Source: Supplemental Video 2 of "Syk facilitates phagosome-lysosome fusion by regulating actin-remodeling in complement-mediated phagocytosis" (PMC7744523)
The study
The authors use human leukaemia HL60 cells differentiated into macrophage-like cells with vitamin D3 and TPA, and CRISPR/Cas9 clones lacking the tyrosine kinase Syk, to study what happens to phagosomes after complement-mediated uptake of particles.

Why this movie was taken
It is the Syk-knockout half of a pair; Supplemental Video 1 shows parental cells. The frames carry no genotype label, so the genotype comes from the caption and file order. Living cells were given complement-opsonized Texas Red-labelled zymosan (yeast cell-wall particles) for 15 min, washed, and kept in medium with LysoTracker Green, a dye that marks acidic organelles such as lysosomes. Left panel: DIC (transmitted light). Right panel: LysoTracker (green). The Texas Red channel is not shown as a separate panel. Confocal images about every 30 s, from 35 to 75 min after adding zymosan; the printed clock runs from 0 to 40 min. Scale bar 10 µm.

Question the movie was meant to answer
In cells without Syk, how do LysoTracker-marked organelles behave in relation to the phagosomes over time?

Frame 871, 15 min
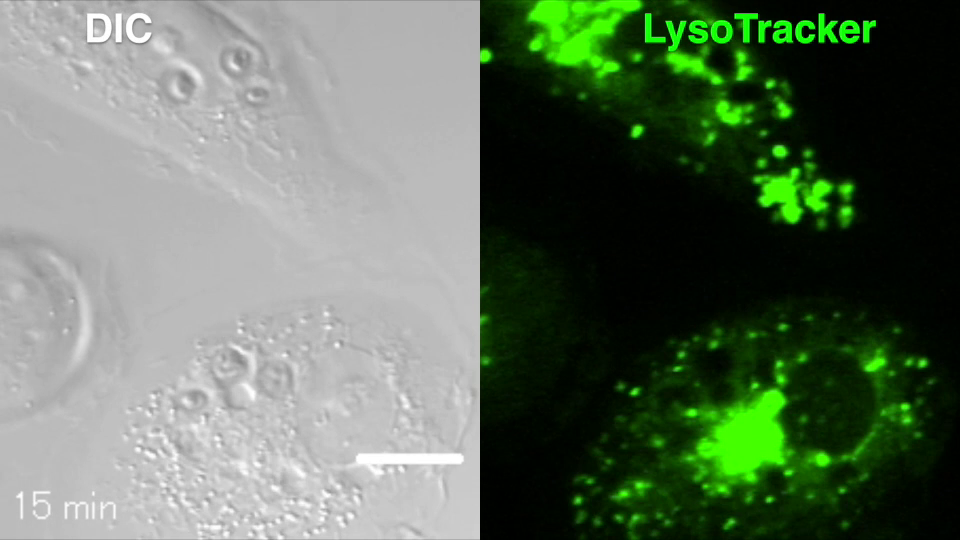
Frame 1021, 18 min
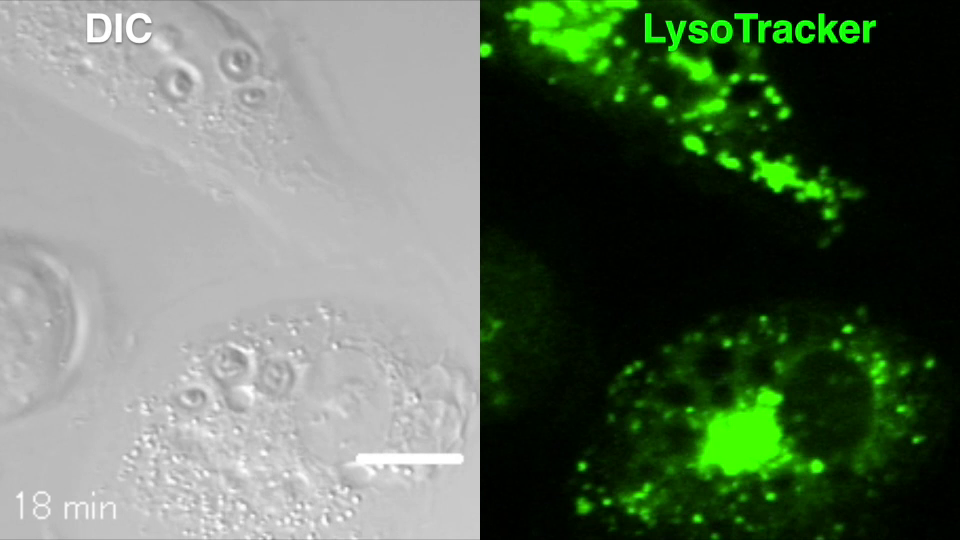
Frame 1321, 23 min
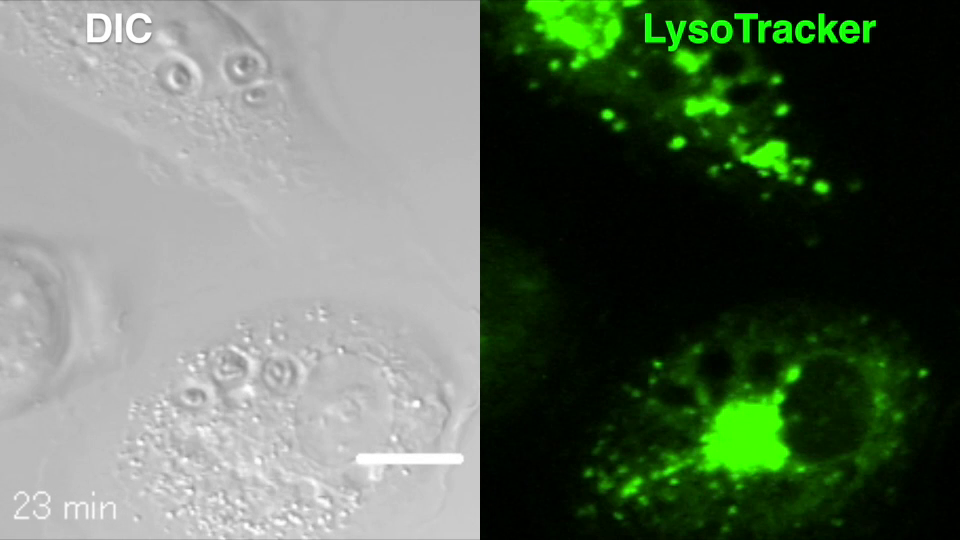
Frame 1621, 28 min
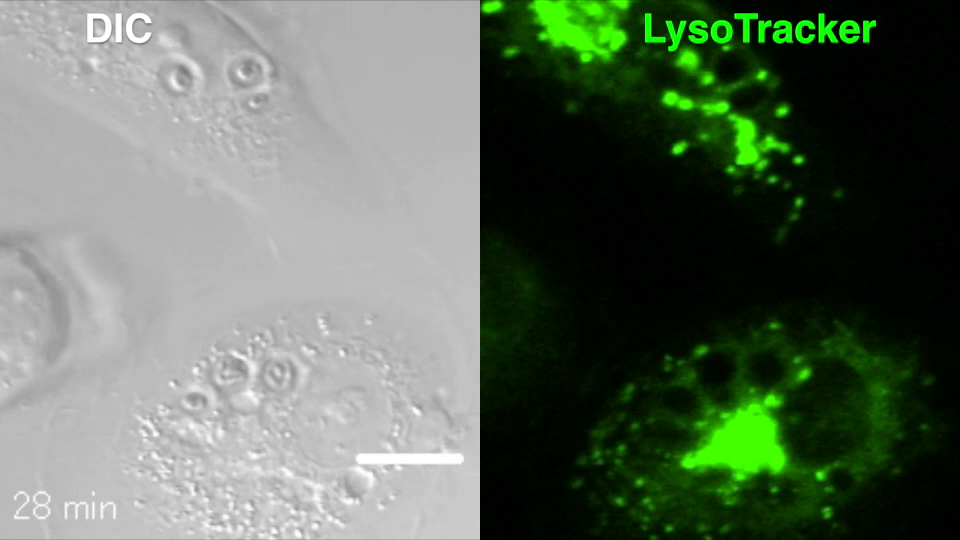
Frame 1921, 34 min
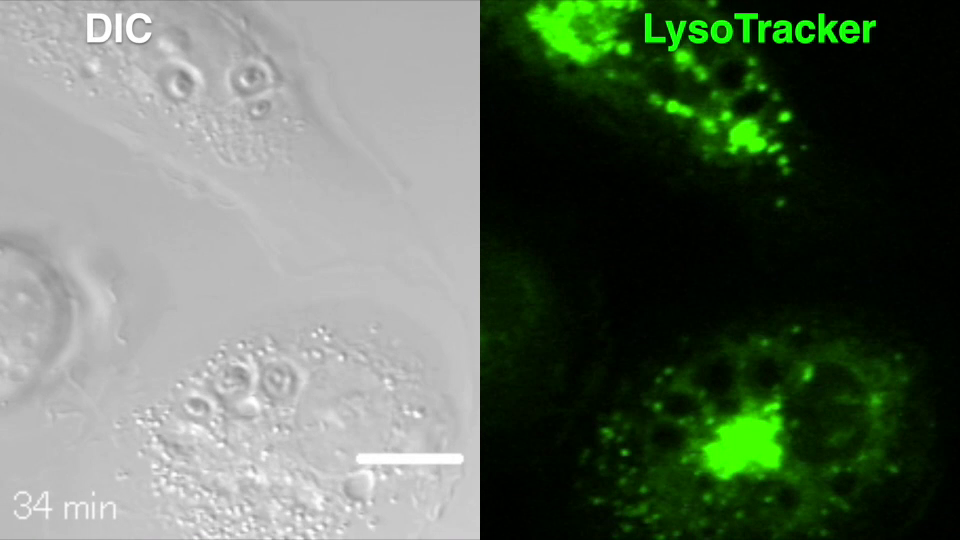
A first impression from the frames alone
A loose lysosome pool becomes one cohesive cluster and travels inward as a unit. Seen: until about 14 min the extension's organelles gather and scatter between successive images. From about 15 min a dense clump keeps its identity while small puncta circle it. It briefly stretches at 18-21 min, moves roughly 5 µm inward between about 22 and 34 min, then stops next to a dark phagosome and well short of the cell's largest acidic mass. Established: single lysosomes usually make short bidirectional runs on microtubules, and perinuclear clustering depends on dynein and tethering. Inference: the organelles probably became crosslinked, or collected at a non-centrosomal microtubule focus, giving a second lysosome centre that stalls at the phagosome. A failed collective delivery would be a new way to see the Syk defect: transport arrives but conversion does not follow.

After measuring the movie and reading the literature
One clump of acidic organelles slides inward
In one cell without Syk, scattered acid-filled organelles in a thin extension gather into a lasting clump that slides about 5 µm inward while the cell's outline stays put; grainy cell contents seem to retreat at the same time, and whether they carry the clump could not be settled.

The count is one clump in one Syk-null cell, and the decisive test did not settle its cause.

What is seen. Until about 14 min, acidic organelles in the upper cell's extension gather and scatter; the largest blob loses identity three times, with jumps up to 9 µm. From 14 min one clump never loses overlap between images, and its share of distal signal grows from 0.64 to 0.88. It moves from about 20 to 15 µm along the cell axis, mostly between 22 and 30 min, and stays there. A neighbouring cell shifts 0.2 µm, so this is not drift. The clump is not rigid: patch correlation at 14-31 min is no higher than before, and its saturated core hides its members.

What may explain it. In DIC, granules fill the extension at 14.7 min and have drawn back by 24-33 min, leaving a smooth lamella with its outline in place. The granule front retreats with the clump (r about 0.93 at two of four thresholds). But the lysosomes may be those granules. When I masked LysoTracker-positive pixels, the remaining texture followed the clump weakly (r 0.14-0.60), and its increments did not follow or ran opposite. Few pixels were left, so this neither refutes nor supports carriage by cytoplasm. Proximal granules did not translate and dim puncta stayed distal. I still favour withdrawal of the granular zone, at about 50%; tethering or a second microtubule focus remains at about 25%. No mechanism was tested.

What is not special. Organelle images become steadier with time in all four cells measured, two knockout and two parental, so the settling cannot be credited to the clump or to Syk loss.

What it does not show. Targeted delivery is weakly supported: acidic organelles surrounded this phagosome early, and the phagosome itself approached the clump. Its interior signal is contaminated by neighbours. That knockout lysosomes approach without fusing is already the paper's conclusion, quantified on many phagosomes and linked to actin. Fig. 3d shows this clump, unmarked.

The other three movies lack a comparable extension. Co-moving acidic organelles in an egg-extract gel and lysosomes clustering before fusion are known. What remains new is one tracked clump. Progress needs more cells with extensions in both genotypes, plus tubulin and a second organelle marker.

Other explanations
1. Tethered or crosslinked lysosomes, or a non-centrosomal microtubule focus, moved by motors (about 25%). For: continuous envelope, growing share of signal, dim puncta not swept along, masked DIC test does not show other granules co-moving. Against: patch coherence does not rise when the clump forms; stabilisation is general in 4 of 4 cells. Missing: tubulin, LAMP1, exchange measurements.

2. Failed collective delivery aimed at the phagosome (about 5-10%). For: 1 of 1 clump ends 3.3-3.7 µm centre to centre from a phagosome; its inner signal stays low late (26-50). Against: acidic organelles already surrounded this phagosome early, it moves towards the clump, and the stop coincides with the new edge of the granular zone. Its inner signal fluctuated (up to 155 at 16.8 min) because neighbours overlap it, so its non-conversion is not cleanly measured.

3. Chance projection or saturation merging (about 10%). For: saturated core, 31 s sampling; plane versus projection unknown. Against: no identity loss after 14 min.

4. Light exposure or settling as cause of the general slowing, a contributor rather than an exclusive rival (about 30%). For: present in both genotypes. No unilluminated control.

5. Stage drift (<1%): excluded.

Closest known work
PMC7744523 (opened): source paper and nearest result. Same: lysosomes approach Syk-KO phagosomes without fusion, and this very clump is in Fig. 3d. Left as new: only the tracking of one clump's formation and inward shift.

PMC7759381 (opened, passages): in frog egg extract acidic organelles move with ER, microtubules and actin as an integrated gel. Same idea of co-movement; differs in system and direction.

PMC9055556 (opened, passages): lysosomes cluster around single autophagosomes before fusion. Same: clustering near a fusion target; differs: autophagosome, no travelling clump.

PMC12143387 (not opened; search abstract): HOPS-dependent autophagosome-lysosome clusters after Syntaxin17 loss in fly cells; precedent for tethering when fusion is blocked.

PMC8938454, PMC8938451 (not opened; search abstracts): RUFY3/RUFY4 and dynein bring lysosomes inward; not collective clump motion.

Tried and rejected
Independent DIC granules co-moving with the clump: tested by masking LysoTracker-positive pixels; weak or contrary, few pixels, inconclusive.
Stage drift: rejected.
Retraction of the whole cell outline: rejected, lamella outline persists.
Clump-specific stabilisation: rejected, similarity rises in 4 of 4 cells; in one region (lower cell left) it peaked at 0.42 and fell to 0.37.
Increase in patch coherence at about 15 min: not found.
DIC fronts at the two lower thresholds: no correlation, attributed after the fact to lamella edges.
Parental secondary bright body as a matching clump: rejected, it sits on an acidified phagosome.
A check failed on a function argument and was redone as a check.

